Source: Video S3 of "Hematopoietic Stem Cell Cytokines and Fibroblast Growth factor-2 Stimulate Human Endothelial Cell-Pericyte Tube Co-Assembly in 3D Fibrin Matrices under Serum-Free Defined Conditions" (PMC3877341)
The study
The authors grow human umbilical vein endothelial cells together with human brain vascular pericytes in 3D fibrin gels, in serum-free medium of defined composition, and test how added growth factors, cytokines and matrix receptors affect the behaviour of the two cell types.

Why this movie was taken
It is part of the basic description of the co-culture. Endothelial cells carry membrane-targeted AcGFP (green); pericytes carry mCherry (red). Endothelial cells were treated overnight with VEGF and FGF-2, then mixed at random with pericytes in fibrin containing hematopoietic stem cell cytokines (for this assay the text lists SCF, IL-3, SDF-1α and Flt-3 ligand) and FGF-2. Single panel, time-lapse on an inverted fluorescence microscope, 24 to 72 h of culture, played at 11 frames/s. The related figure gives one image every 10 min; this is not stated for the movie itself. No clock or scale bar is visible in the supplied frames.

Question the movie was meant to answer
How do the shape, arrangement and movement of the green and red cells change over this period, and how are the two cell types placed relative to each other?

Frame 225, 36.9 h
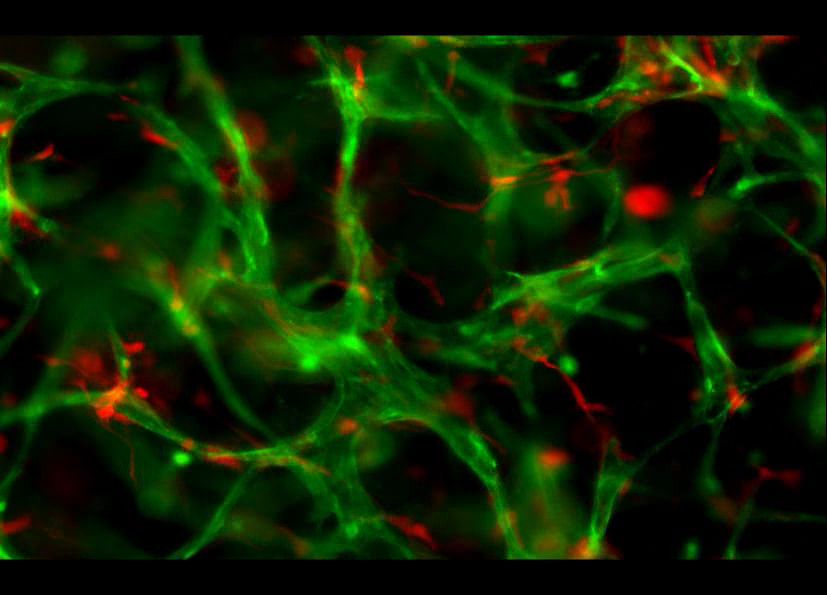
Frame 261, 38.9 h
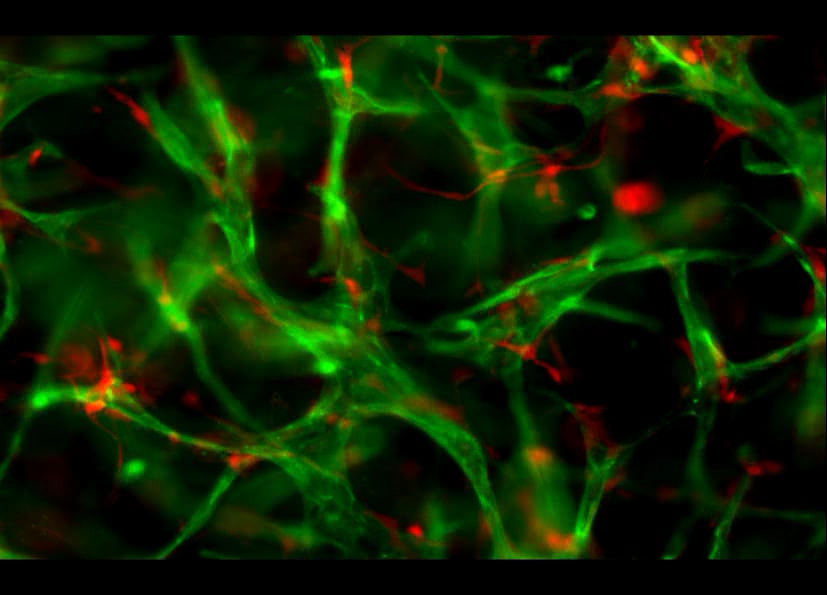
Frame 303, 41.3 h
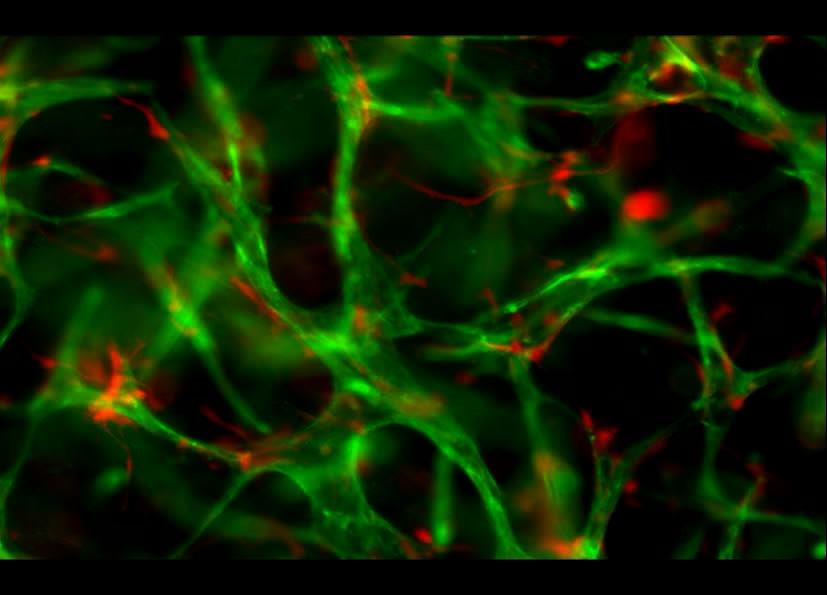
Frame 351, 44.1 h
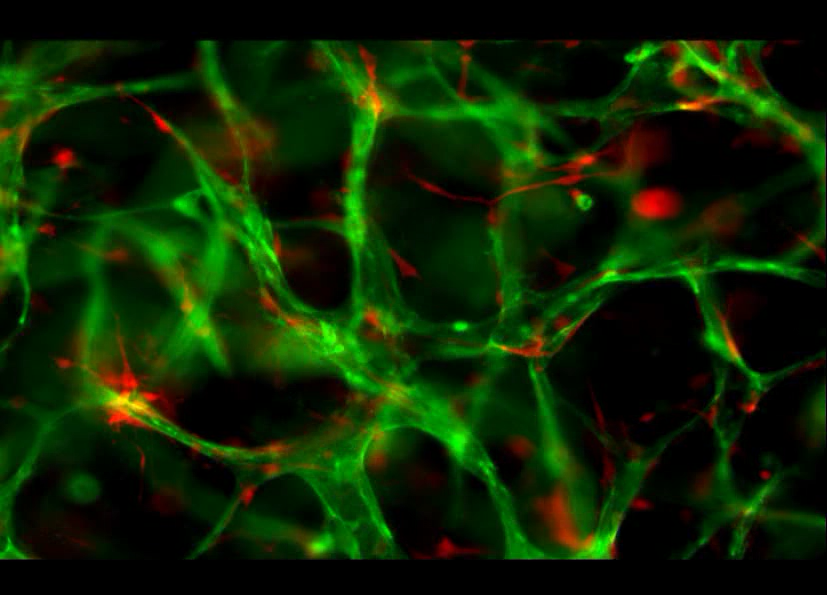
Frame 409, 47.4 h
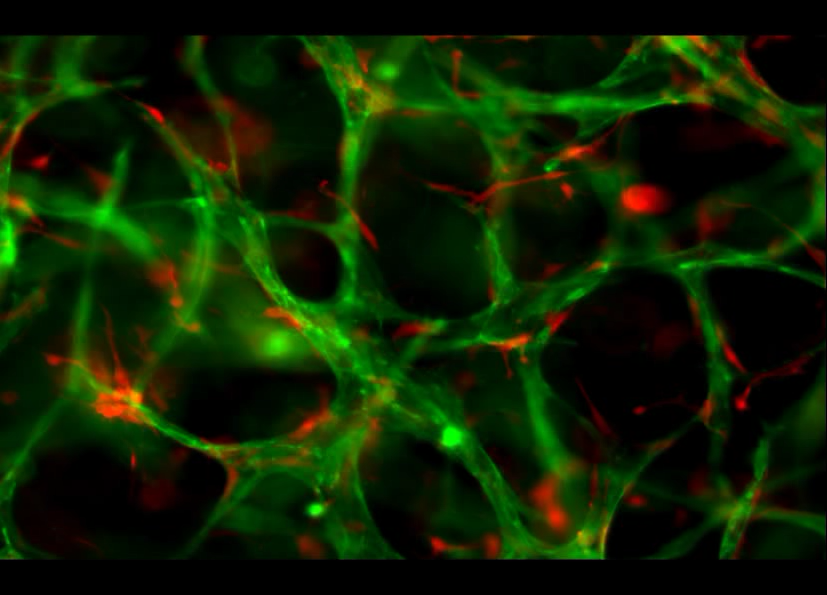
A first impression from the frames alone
Endothelial remnant rounds up, docks on a pericyte, overlaps its mCherry and disappears: possible pericyte uptake. Frames: at 36.3-36.9 h a thin AcGFP strand remains where the sprout's upward link broke. A shorter textured body is there at 37.7 h and a small ring at 38.9 h. By 40.4 h the ring sits on the tip of a short pericyte process and stays there to 44.1 h. At 44.6-45.9 h AcGFP and mCherry overlap in it and it moves up toward the pericyte's long process. It is faint at 47.3-47.4 h and not visible at 48.6 h. The notes stop at docking; capture, overlap, transport and loss are new. Pericytes are known to be able to phagocytose. Inference: the pericyte may clear endothelial debris from pruned links. Simple adhesion, focus loss, or death and bleaching of the fragment would look similar.

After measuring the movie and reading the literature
Detached endothelial cell leaves pericyte, perhaps rejoins vessel
In one movie a vessel-lining cell breaks off, rounds up, sits on a pericyte for about four hours, moves away and probably merges with the next vessel, so it is probably not eaten by the pericyte.

Three things this claim needs cannot be tested here: depth (contact or engulfment), junctions (true rejoining) and cultures without pericytes (cause). The claim is therefore narrow.

When a vessel link breaks, its cells may die and be cleared, or survive and move to a neighbouring vessel. The first reader saw a green remnant dock on a pericyte, overlap its red label and vanish, and proposed uptake. The docking is real, but the vanishing lies between sampled frames.

At two-frame steps an elongated green body leaves the right sprout, separates at about f205-207, loses its upper end and is round by f243. Its width, 12.6-15.7 px, matches round endothelial cells in the film. It extends a protrusion to a pericyte tip, moves about 36 px there in 2.3 h and stays about 4 h. After the colours overlap, it moves off, the red stub stays put and green there returns to background. It crosses to a second pericyte, where mean green rises from 44 to 99 and falls to 33, and green appears on the side of the endothelial sheet.

Some measurements go against an intact cell. Green in the tracked disc falls about 64% between f351 and f411, and red at f411 stays above its pre-docking level. Elongation, defocus and neighbouring signal can explain this; partial loss or exchange cannot be excluded. The last green is spotty, so death at the sheet edge remains possible.

I followed seven detached round cells by eye. Of five at a pericyte, three left it, one stayed throughout (S4), and one in S2 shrank and left a green dot on the pericyte, a possible uptake. Four of seven rejoined or probably rejoined endothelium; two of those, in this movie, did so without evident docking. Thus survival after detachment recurs, but pericyte help is not favoured by the counts, and the two-pericyte route is securely seen once. In S1, debris persists despite pericyte contact.

The source text searched and Figures 1 and 6 do not report this; the remaining figures were not opened. Movement of endothelial cells from regressing segments into neighbours is established (PMC4401640). What may be new is the fully detached, rounded stage with a stop on a pericyte. Confocal stacks with junction and death markers, with and without pericytes, would decide.

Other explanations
1. Pericyte uptake (about 10% for the index cell). For: mCherry overlap at f357-369 and f417-427, falling green by f411, residual red at f411 above pre-docking level; S2 cell C shrinks against a pericyte at f115-135 and a green dot stays on the red body to f175, possible uptake or membrane transfer, 1 of 5, although another green profile meets it then. Against: the index cell leaves the first pericyte, which keeps no measurable green, and green in the second returns to baseline. S1 debris persists to f741 after pericyte contact (identity by eye), and the S4 cell persists f1-751.
2. Leaves the pericyte but dies or fragments at the sheet edge (about 20%). For: green loss and spots at f429-445. Against: protrusions and movement until then.
3. Projection: cell moves in fibrin at another depth, pericytes incidental (about 10%). For: wide-field; two S3 cells move and rejoin without docking. Against: protrusion to the process tip, about 4 h stationary there, both colours sharp together.
4. Plain focus loss or bleaching at 47-48.6 h: unlikely as the cause of the reported disappearance, because green can be followed on to the second pericyte.

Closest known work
Nearest: PMC4401640 (opened, a check, passages): in mouse retina and zebrafish, ECs migrate out of regressing segments and integrate in neighbouring vessels, mostly without death, leaving basement membrane and pericytes. Same: a cell from a broken link survives and ends at a neighbour. What is left as new: one cell, in vitro, fully detached and rounded, stopping on a pericyte and crossing a second.
PMC6770602 (opened, a check, passages): two-colour aortic-ring imaging; ECs and pericytes move independently along sprouts; no detached-cell transfer in passages read.
PMC6045577 (opened, a check, passages): intravital cornea EC/pericyte imaging with pruning; no matching event in passages read.
PMC12428674 (opened, a check, passages): review of failed clearance of dead mural cells; not pericyte uptake of ECs.
Not opened, abstracts only: PMC4401649, PMC3795766 (pruning by rearrangement), PMC6031709 (EC apoptosis in pruning); PMC12321763, PMC6173884 (pericyte bridges, nanotubes).

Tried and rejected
Retained-green test in pericyte masks: green rises during overlap (a working positive) and returns to local background; diffuse or quenched GFP would be missed. Pixel correlation weak and uninformative. Constant total green as proof of an intact cell: rejected, it falls about 64% by f411. 'No mCherry carried away': weakened, f411 red is above pre-docking level. Tracker failed after f427. No exact duplicate frames in f181-479, but neighbours are blended. Size in micrometres not claimed. Docking enrichment and comparison without pericytes not tested. Seven of ten literature searches used; no direct report found, weak evidence of absence.

